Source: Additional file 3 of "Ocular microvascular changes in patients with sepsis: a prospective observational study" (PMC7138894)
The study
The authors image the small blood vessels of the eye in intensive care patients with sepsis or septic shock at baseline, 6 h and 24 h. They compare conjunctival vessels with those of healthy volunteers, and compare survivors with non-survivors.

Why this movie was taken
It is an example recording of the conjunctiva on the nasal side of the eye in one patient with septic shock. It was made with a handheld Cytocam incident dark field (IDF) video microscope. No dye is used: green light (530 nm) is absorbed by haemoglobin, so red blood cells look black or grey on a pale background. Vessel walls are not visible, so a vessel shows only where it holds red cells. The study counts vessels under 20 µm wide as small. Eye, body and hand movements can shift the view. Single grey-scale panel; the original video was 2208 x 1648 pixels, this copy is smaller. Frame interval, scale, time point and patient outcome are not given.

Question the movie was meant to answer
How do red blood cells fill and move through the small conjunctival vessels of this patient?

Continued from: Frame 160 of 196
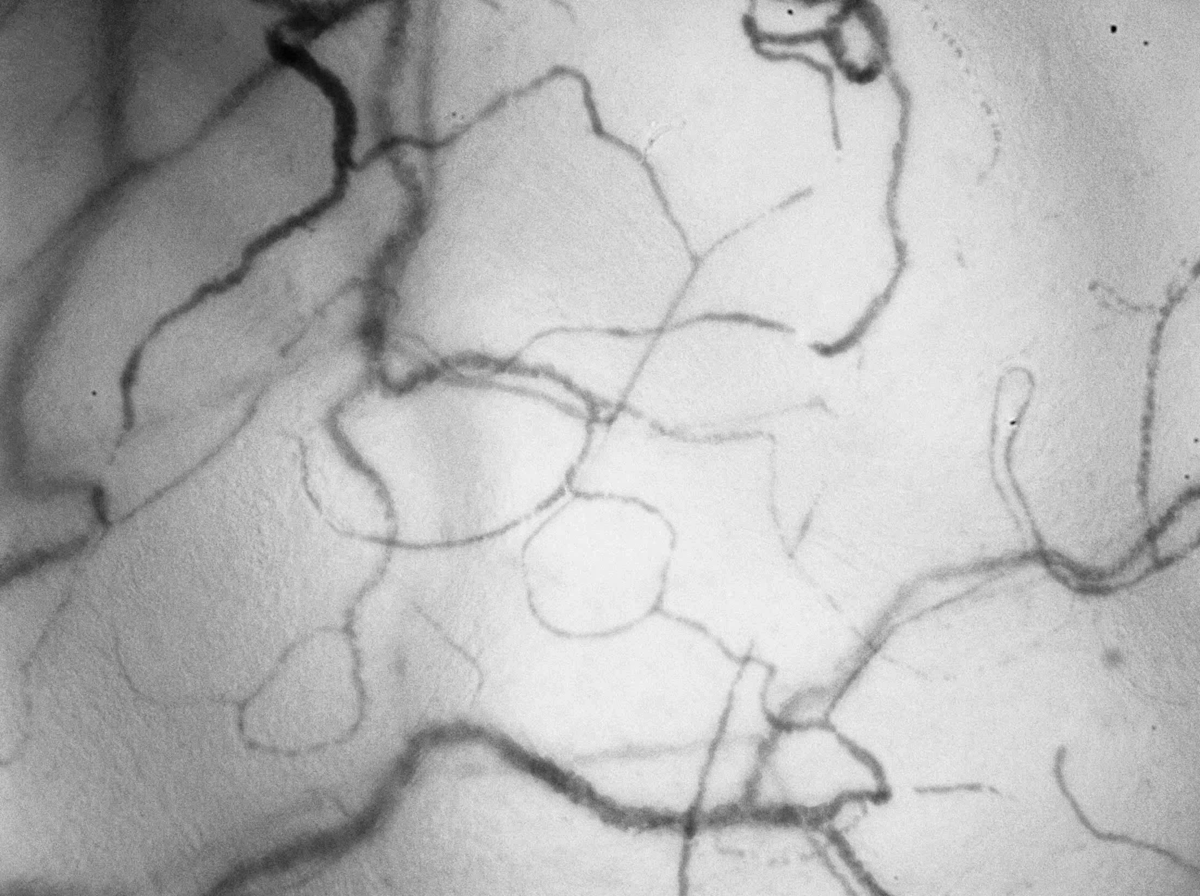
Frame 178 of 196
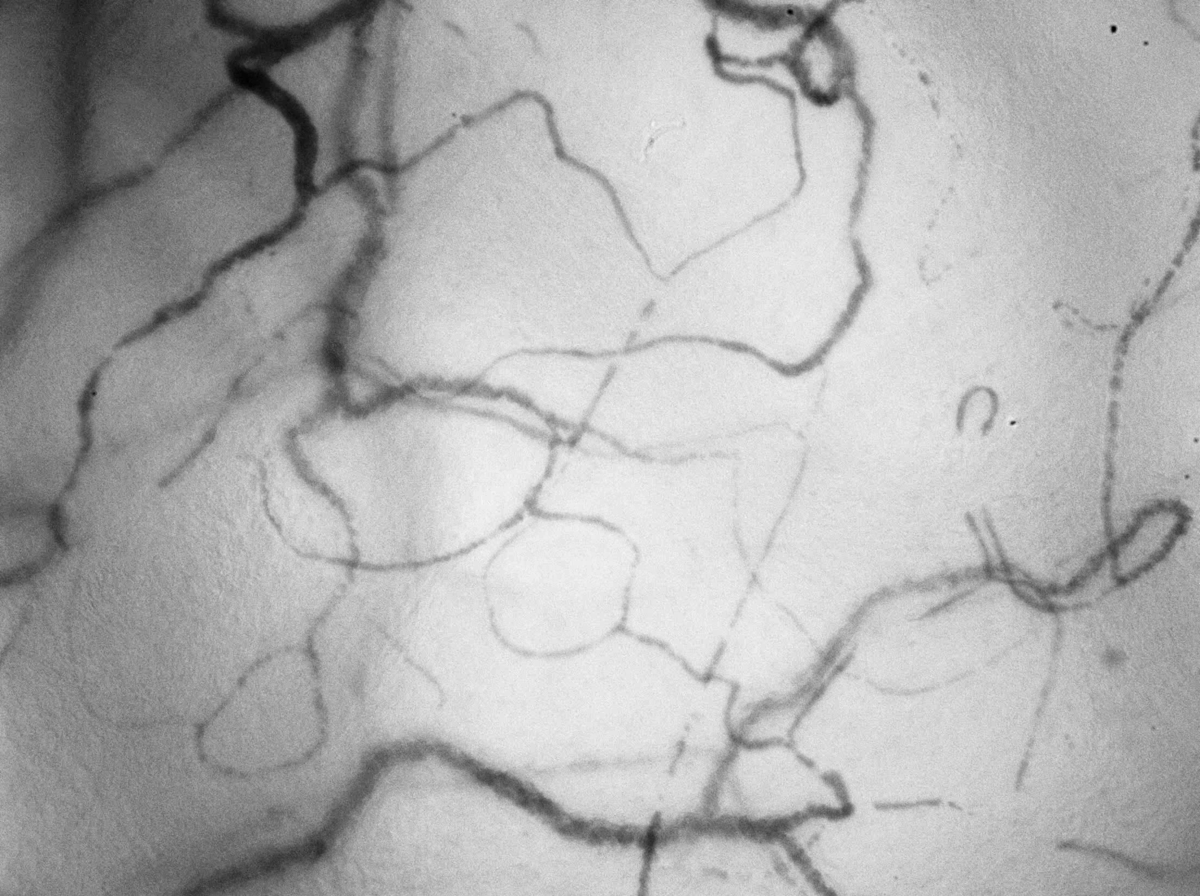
Red cells complete the passage across the large trunk. The long straight vessel's dense column withdraws downward past the ring's outlet, and its tail reaches the crossing while red cells still fill the far side. Plasma follows, then a thin, broken file arrives from above. The vessel therefore crosses the trunk and is flowing again, with fluctuating supply.

The bottom of the central arcade remains stopped. Its cells have crept only slightly since the arrest began, and the side-branch mouth still holds plasma, while the parent vessel, ring and lower loop keep moving.

In the right branch of the upper junction, the filled front travels away to the coiled vessels, with plasma ahead of it. The oblique vessel then breaks into short runs before the branches above do, as expected if it supplies them.

The break in the left-hand trunk moves up the trunk, with new gaps entering behind it, so this wider vessel drains upward while carrying dilution. A dense train climbs the hairpin and rounds its crest, and two successive trains in the far branch repeat drainage toward the collecting vessel.

This interval thus pairs one recovered vessel with one sustained local arrest.

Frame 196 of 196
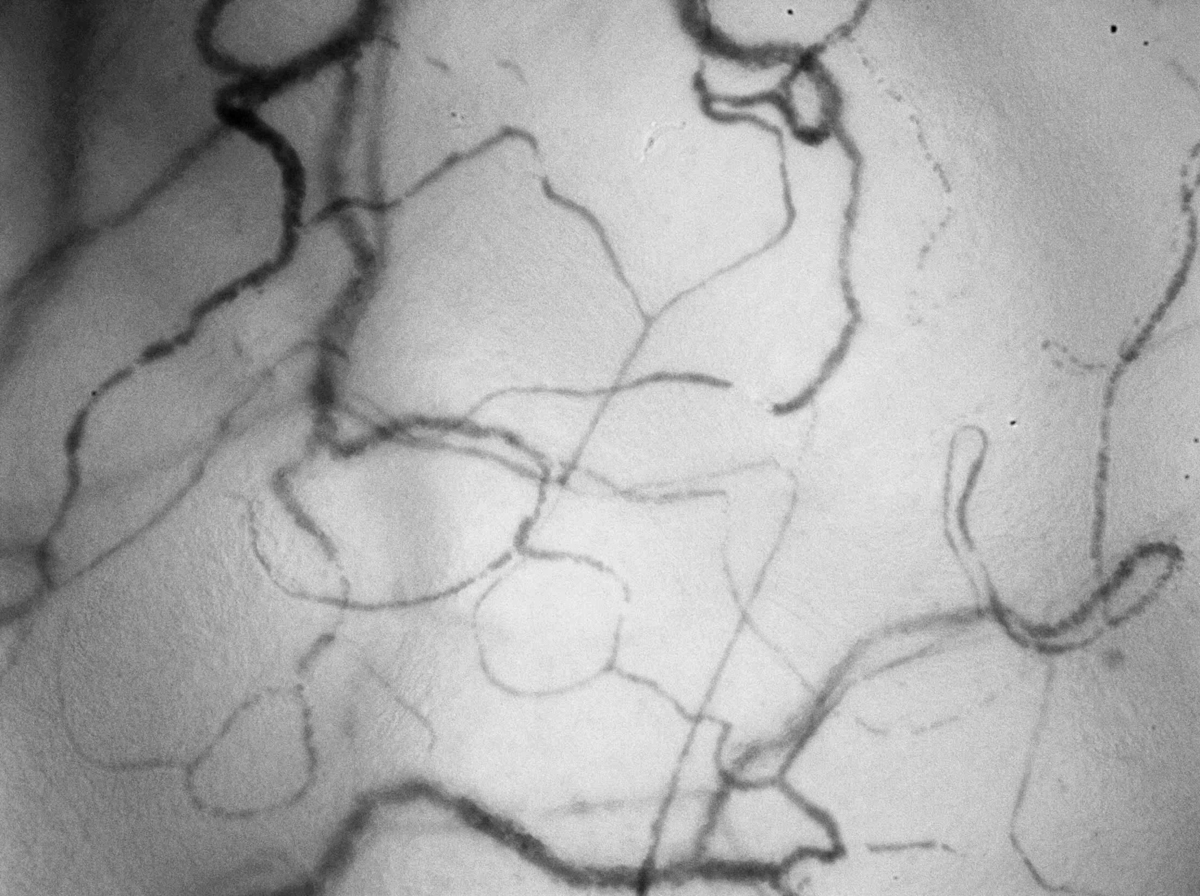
Red cells return to most diluted routes as the recording ends, but the central arcade doesn't restart. Its bottom stays filled and almost motionless, as it has since about frame 124, with plasma at the side-branch mouth. The ring's return still reaches the central junction, so the arcade's right limb keeps draining slowly.

In the long straight vessel, a column advances down past the ring's outlet and through the trunk crossing until the path is continuous. Gaps climb the oblique vessel to the upper junction, enter both branches, and in the right branch travel to the coils with red cells close behind. This confirms that the junction divides incoming blood.

A short dense train crosses the capillary arc, divides within the lower loop and emerges into the vessel above. In the upper branch, another plasma gap travels right almost to the bend. The hairpin and far branch end with nearly continuous files, while the ring's right side stays beaded.

Across the movie, flow is both diluted and, in places, stopped: some vessels carry moving trains while others stand full of motionless cells. Permanently empty capillaries would be invisible, and neither absolute speed nor sepsis as the cause can be established from this recording alone.

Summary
Conjunctival capillaries and venules form branching and looping routes in which red cells and plasma divide unequally, as they do at diverging junctions in microchannel networks (PMC6941945). Most fine branches carry moving trains separated by plasma. The lower capillary arc supplies both limbs of a loop that drains upward to the central arcade (frames 24–84). The oblique vessel carries blood up to a junction that divides it between two branches (frames 24–33, 152–165). The ring is a bypass: its left side runs down to an exit, where blood enters the outgoing branch or climbs the right side to the central junction (frames 53–73). Some vessels also stop. The right branch of the upper junction stands still until about frame 20 and then restarts. The long straight vessel pauses at 79–84 and halts from about 120 to 147. The ring's right side stops briefly near 102–105. The arcade's bottom pauses at 31–37, then arrests from about 124 to the end, although its parent vessel keeps flowing.

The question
Partly answered. Red cells fill this patient's small vessels intermittently and unequally, and in some they stop. Moving gaps and refilling show flow in the upper branch, arc, lower loop, hairpin and far branch throughout. Standing patterns of cells show arrest in the arcade, the straight vessel and the upper junction's right branch; two of these three restarted within the recording. A dark, filled vessel is therefore not necessarily a perfused one. I saw no sustained reversal: the ring's right side climbs throughout, apart from slowing and its short stop. Speed in real units, flow per vessel and true vessel density remain unknown, and permanently empty capillaries would be invisible. One patient without a matched healthy comparison cannot show that sepsis causes this pattern.

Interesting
First, the arcade stops while its neighbours flow. Its side-branch mouth holds only plasma, and the right limb beyond the junction falls to about half speed. A plug, closure at the mouth or balanced pressures at its two ends could explain this. I'm confident of the arrest, not of its cause. Stalls that are focal, reversible and often recurrent are described in brain capillaries (PMC13681361). Labelled leukocytes and a plasma tracer in an animal model could separate these.

Second, while the straight vessel is halted, red cells still reach the fork above and take the connector to the upper branch. This points to a local or downstream cause rather than lost supply. Imaging its outlet with velocity measurement in both daughters would test it.

Third, the ring slowed twice (frames 38–51, 100–113), each time while a plasma gap crossed the arcade that shares its central junction. Less viscous plasma may let the arcade raise pressure there and oppose the ring's return. Two coincidences are weak evidence; longer space-time recordings and a network flow model could test it.

